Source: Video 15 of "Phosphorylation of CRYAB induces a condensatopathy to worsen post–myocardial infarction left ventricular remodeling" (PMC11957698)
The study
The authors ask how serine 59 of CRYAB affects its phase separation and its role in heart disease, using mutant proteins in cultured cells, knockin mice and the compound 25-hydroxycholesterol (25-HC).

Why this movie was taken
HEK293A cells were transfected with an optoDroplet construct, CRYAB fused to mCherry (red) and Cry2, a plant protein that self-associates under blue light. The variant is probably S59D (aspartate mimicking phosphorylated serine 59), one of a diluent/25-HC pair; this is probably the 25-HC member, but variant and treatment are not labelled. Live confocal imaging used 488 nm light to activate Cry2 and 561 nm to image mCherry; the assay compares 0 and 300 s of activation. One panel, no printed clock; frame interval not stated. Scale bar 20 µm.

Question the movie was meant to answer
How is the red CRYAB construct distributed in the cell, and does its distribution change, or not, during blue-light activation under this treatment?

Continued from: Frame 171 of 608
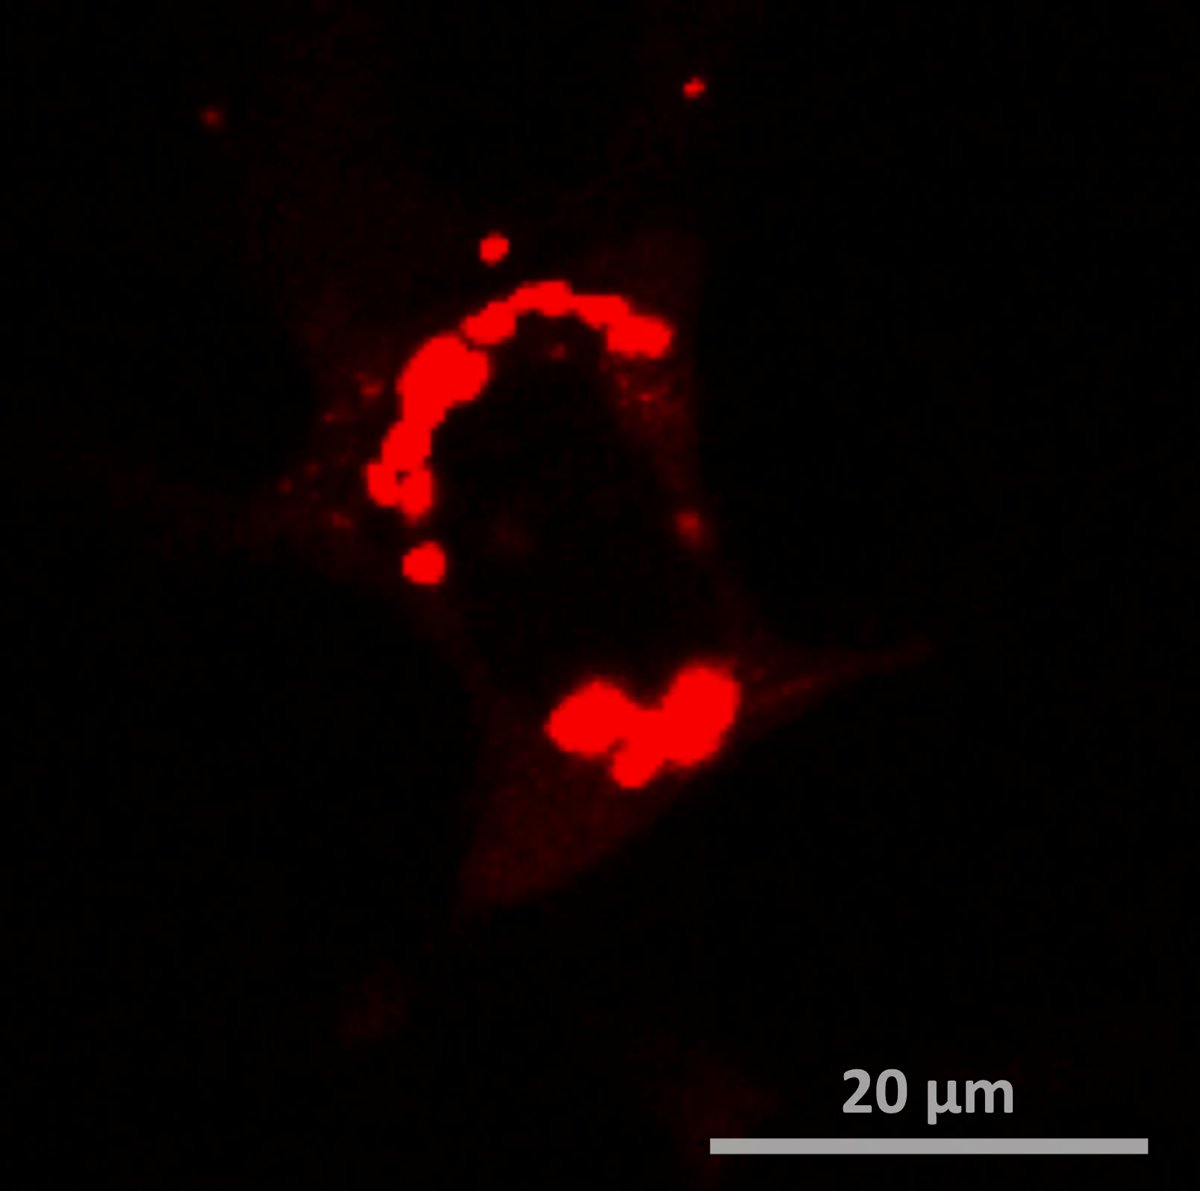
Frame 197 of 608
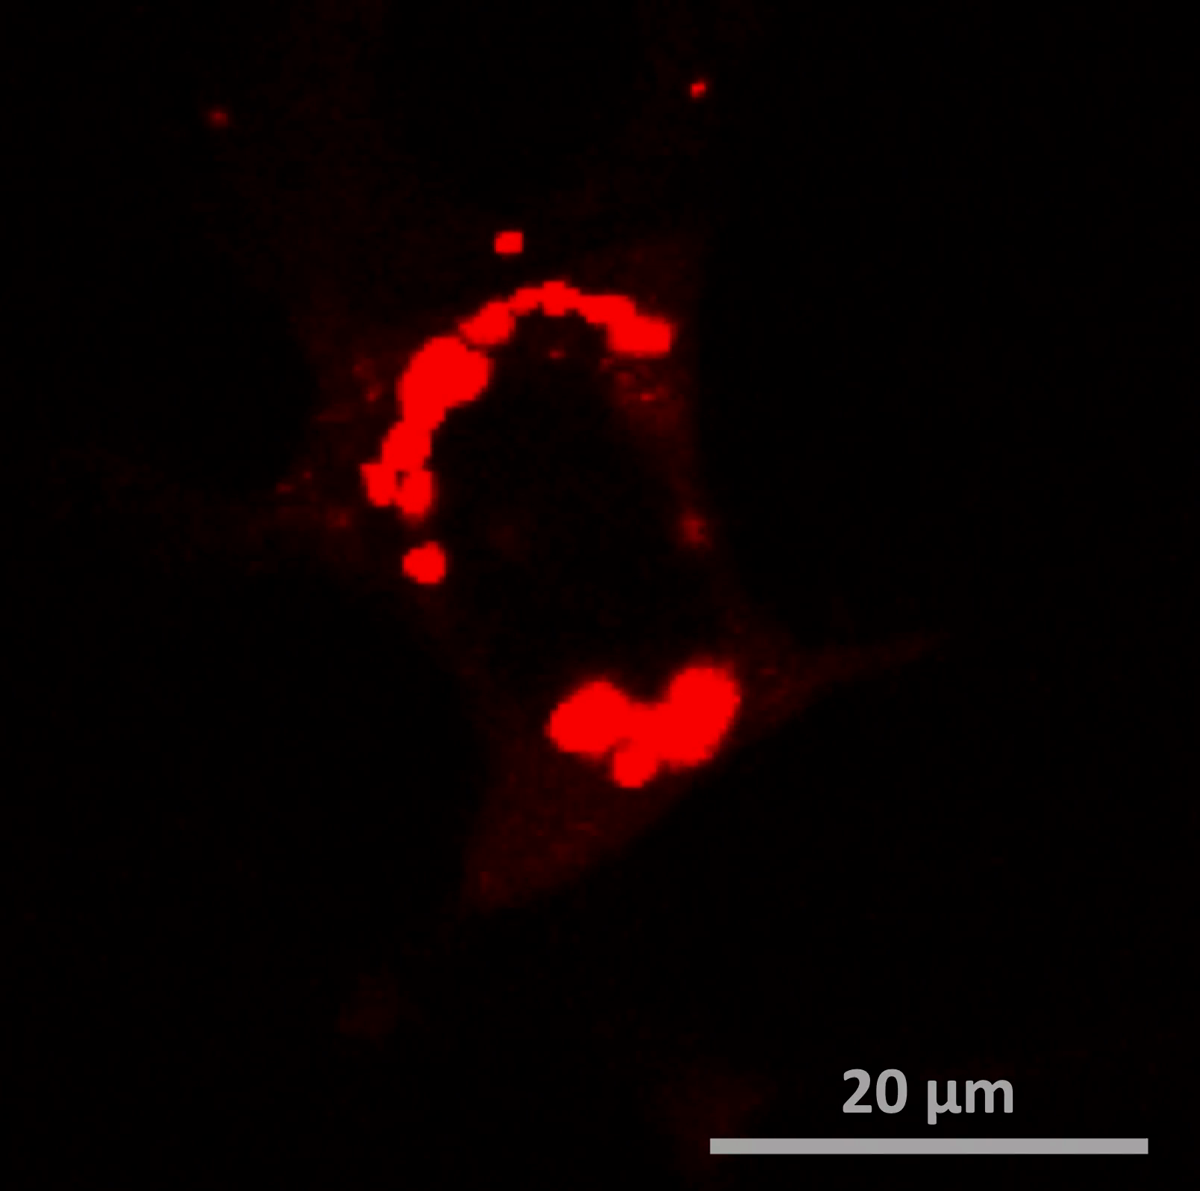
The CRYAB particle in the neighbouring cell makes another short move while the main cell's large bodies stay anchored beside their nucleus. It hovers for most of the interval, dipping slightly toward the border and back, then steps about 0.6 µm, mostly parallel to the border. With its earlier approach and retreat, this gives no consistent heading, so confined diffusion is probable, perhaps with cytoskeletal jostling.

The contacts between large bodies do not progress visibly toward fusion. Necks along the crest hold or look slightly narrower, the small hole between the lobes at the chain's lower end stays open, and the smallest lobe of the far cluster stands out more sharply. These differences are close to the resolution and could come from a small focus change. The crest junction that closed earlier has not reopened, so those two bodies appear to adhere. Adhering, gel-like or very viscous bodies still fit best, and the dilute pool shows no clear loss to condensation.

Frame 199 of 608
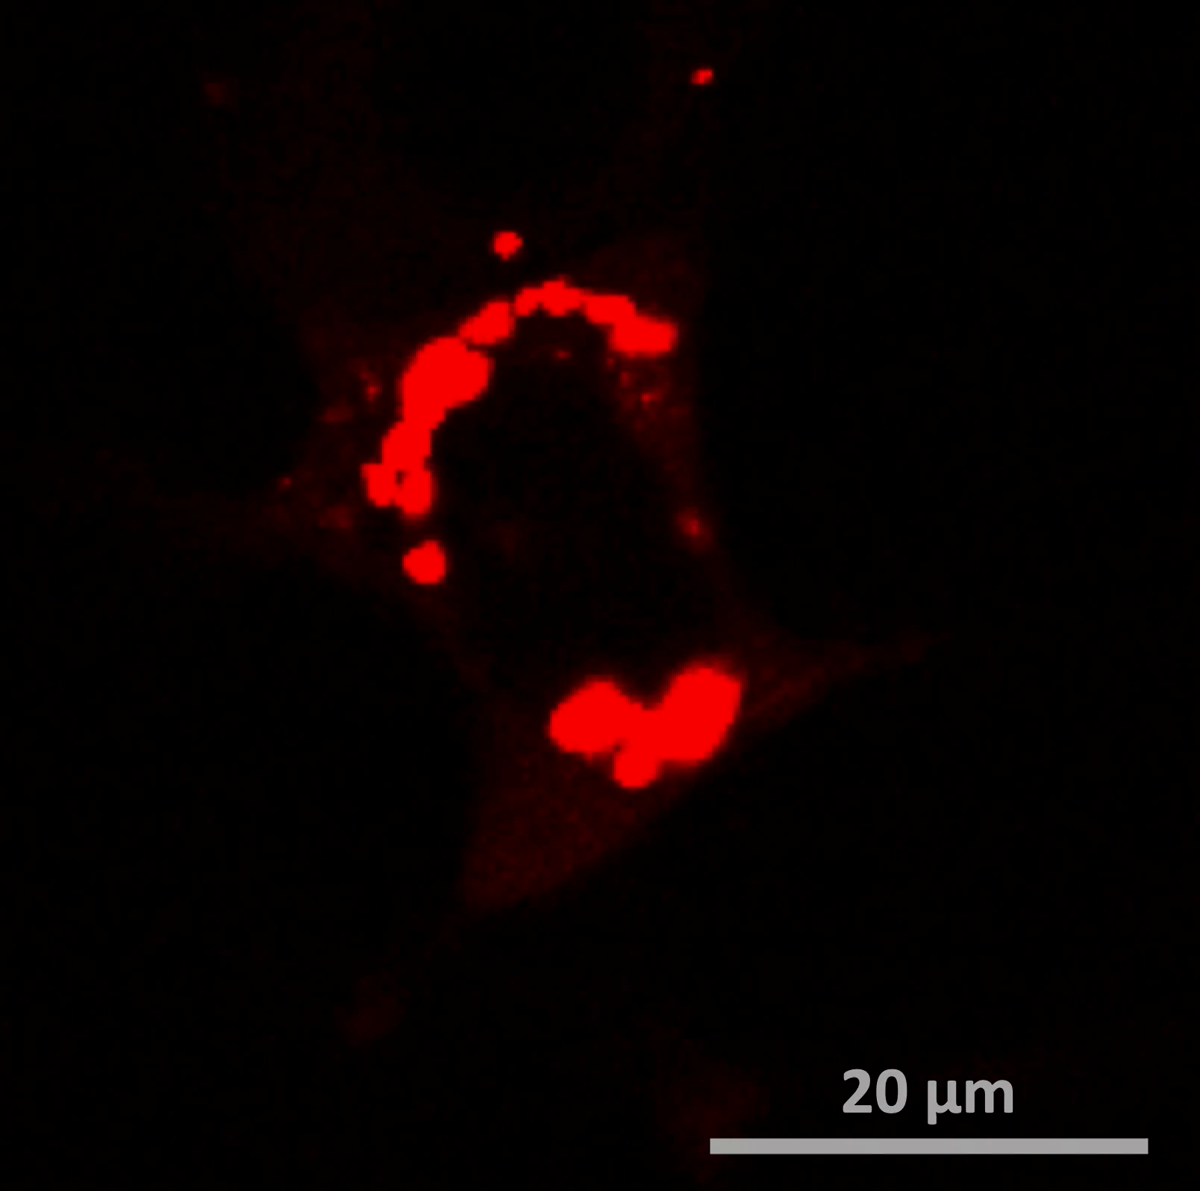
The small CRYAB assemblies of the neighbouring cell keep moving while the main cell's large bodies remain anchored. The puncta on both of the neighbour's flanks appear farther from the main cell, one by about 0.6 µm and the other by about 1 µm, and the second also dims. Transport along the cytoskeleton or diffusion is possible, but over a single step a different particle entering focus could also explain the dimmer one. The particle near the border barely moves. Its outline becomes rounder, too small a change at this resolution to indicate liquid relaxation.

In the chain, the neck thins between the crest body and the small body linking it to the largest one, while the crest junction that closed earlier stays joined. The two junctions thus behave independently, which argues against one shared focus change and for local shifts of single bodies, still without fusion. Puncta on both flanks of the main cell sharpen, but the distal dimming and persisting cytoplasmic pool show no clear net condensation.

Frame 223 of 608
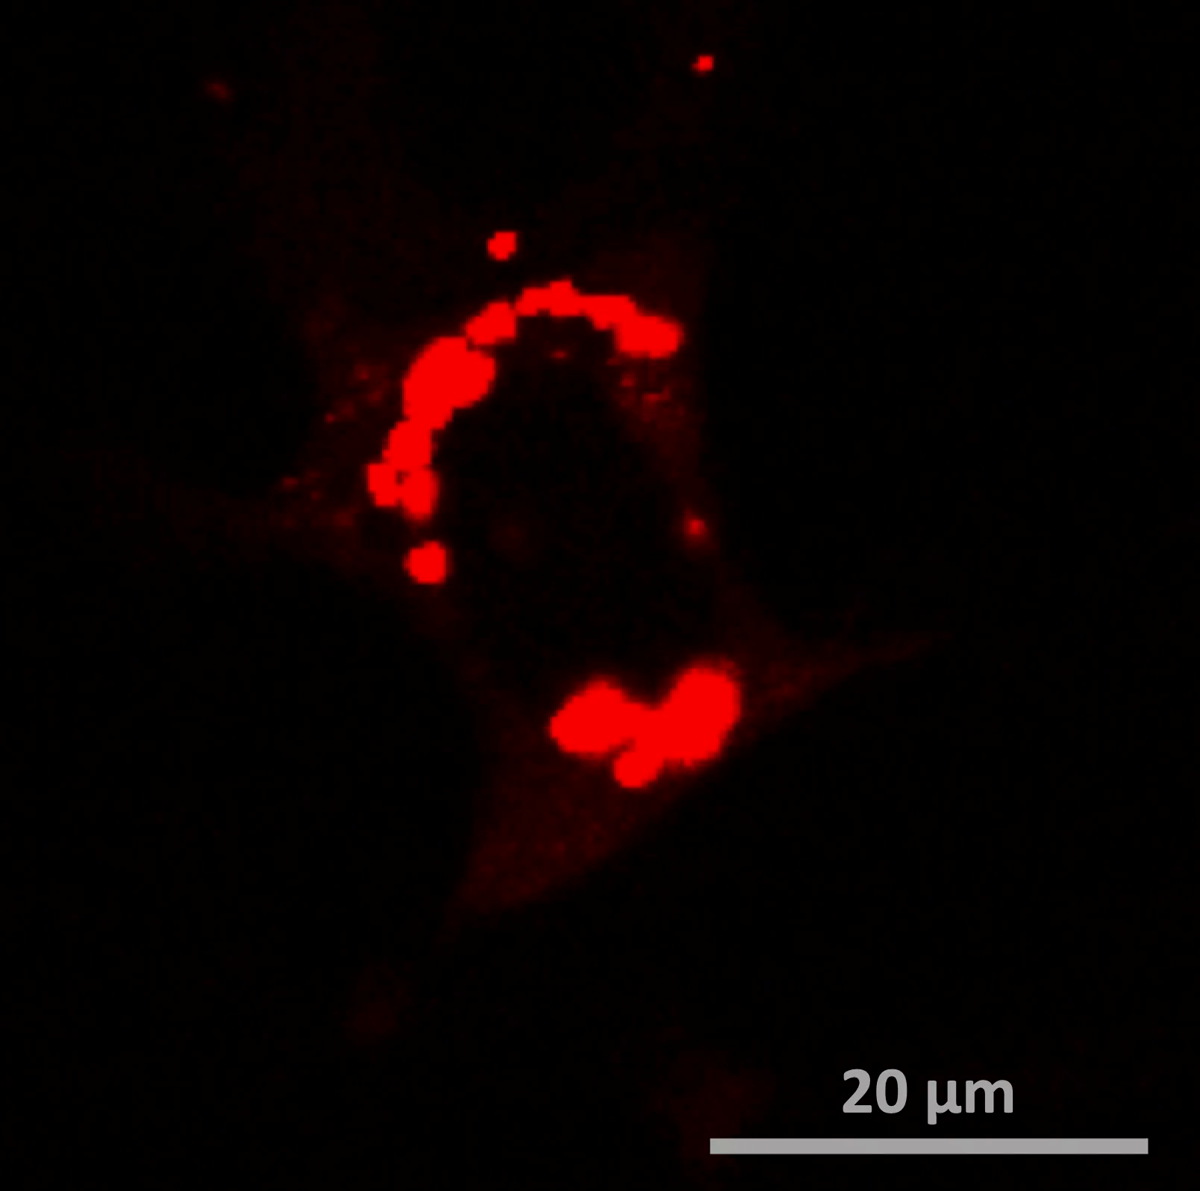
One body in the chain changes partners while the main cell's condensed phase as a whole stays stable. The small body linking the crest to the largest body pulls back from the crest, its neck there narrowing from about 0.6 to 0.4–0.6 µm, while its contact with the largest body widens from about 0.7 to at least 1 µm. Slight rotation or sliding of an adhering body could do this; neither body rounds up, so fusion is not shown. The other crest junction and the small hole between the lobes at the lower end persist, and the far cluster keeps its cleft.

In the neighbouring cell, the sharp punctum on one flank ends about 0.6 µm farther along that flank, away from the main cell, in short steps with a partial return. That irregular path could be diffusion biased by chance, or intermittent transport. The dimmer punctum on the other flank stays in place, and the particle near the border shifts only about 0.2 µm without growing. Beside the chain, one brighter punctum gives way to several dim ones, probably particles exchanging through the focal plane. The thin cytoplasmic pool remains, so net condensation is still not evident.

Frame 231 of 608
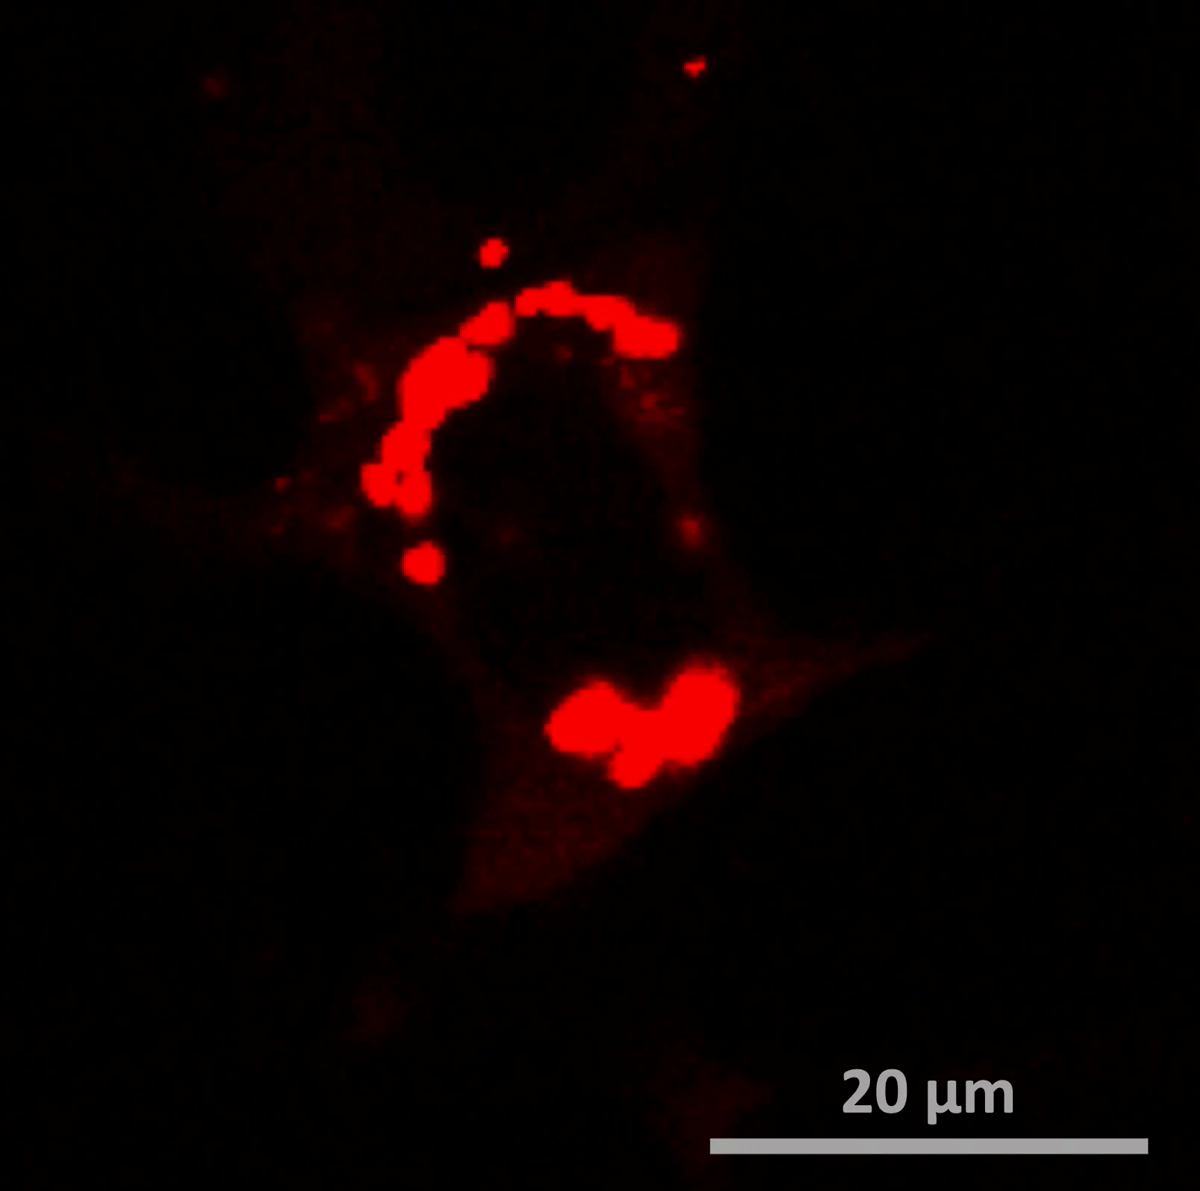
The small CRYAB assemblies move again in a single update, while the large perinuclear bodies hold their arrangement. The particle in the neighbouring cell steps about 0.6 µm obliquely, partly back toward the border. The large bodies shift by only about 0.1 µm, so most of this step is the particle's own motion or movement of its cell. It does not grow, and this reversal again suggests confined wandering, probably diffusion or cytoskeletal jostling.

The neighbour's sharp distal punctum also moves slightly back toward the main cell and looks flatter, which weakens the case for sustained outward transport. In the main cell, puncta on the flank opposite the chain's end and near that end dim or blur, the reverse of what progressive Cry2-driven nucleation would give, though a small focus change could do this.

The neck between the linking body and the crest narrows further while the far cluster's cleft partly closes. Neither fusion nor clear loss of the cytoplasmic pool is visible.

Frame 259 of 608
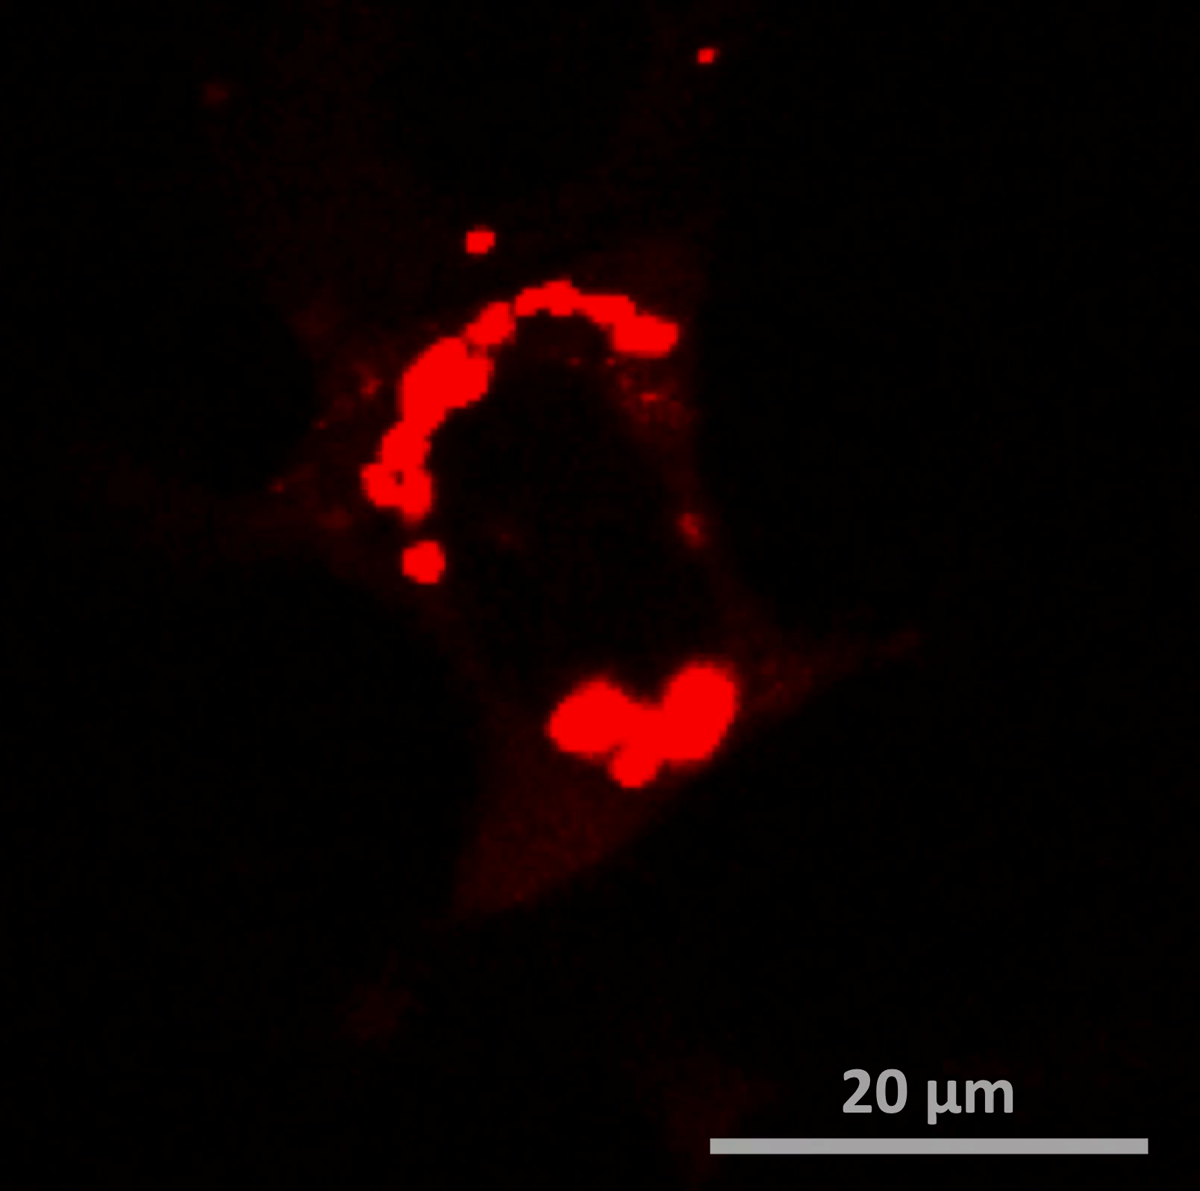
The neighbouring cell's CRYAB particle makes its largest moves for some time, while the main cell's large bodies stay anchored. It steps about 1 µm away from the border, then travels about 1.3 µm along the border in the opposite lateral direction over two updates. Moves without a consistent heading suggest wandering, perhaps helped by cytoskeletal pushes; with sparse sampling, diffusion would look the same. The distal punctum on the neighbour's flank also ends about 0.7 µm farther from the main cell, so outward drift regains a little support.

Neither particle grows as it travels, so they are not visibly sweeping up soluble CRYAB. Fine puncta beneath the chain's right-hand end in the main cell sharpen again, reversing their last dimming; exchange through the focal plane is likelier than fresh Cry2-driven nucleation, particularly as the thin cytoplasmic pool persists. The linking body keeps only a narrow neck to the crest, while the closed crest junction stays joined and the far cluster keeps its cleft. The arrested, gel-like or very viscous reading stands.

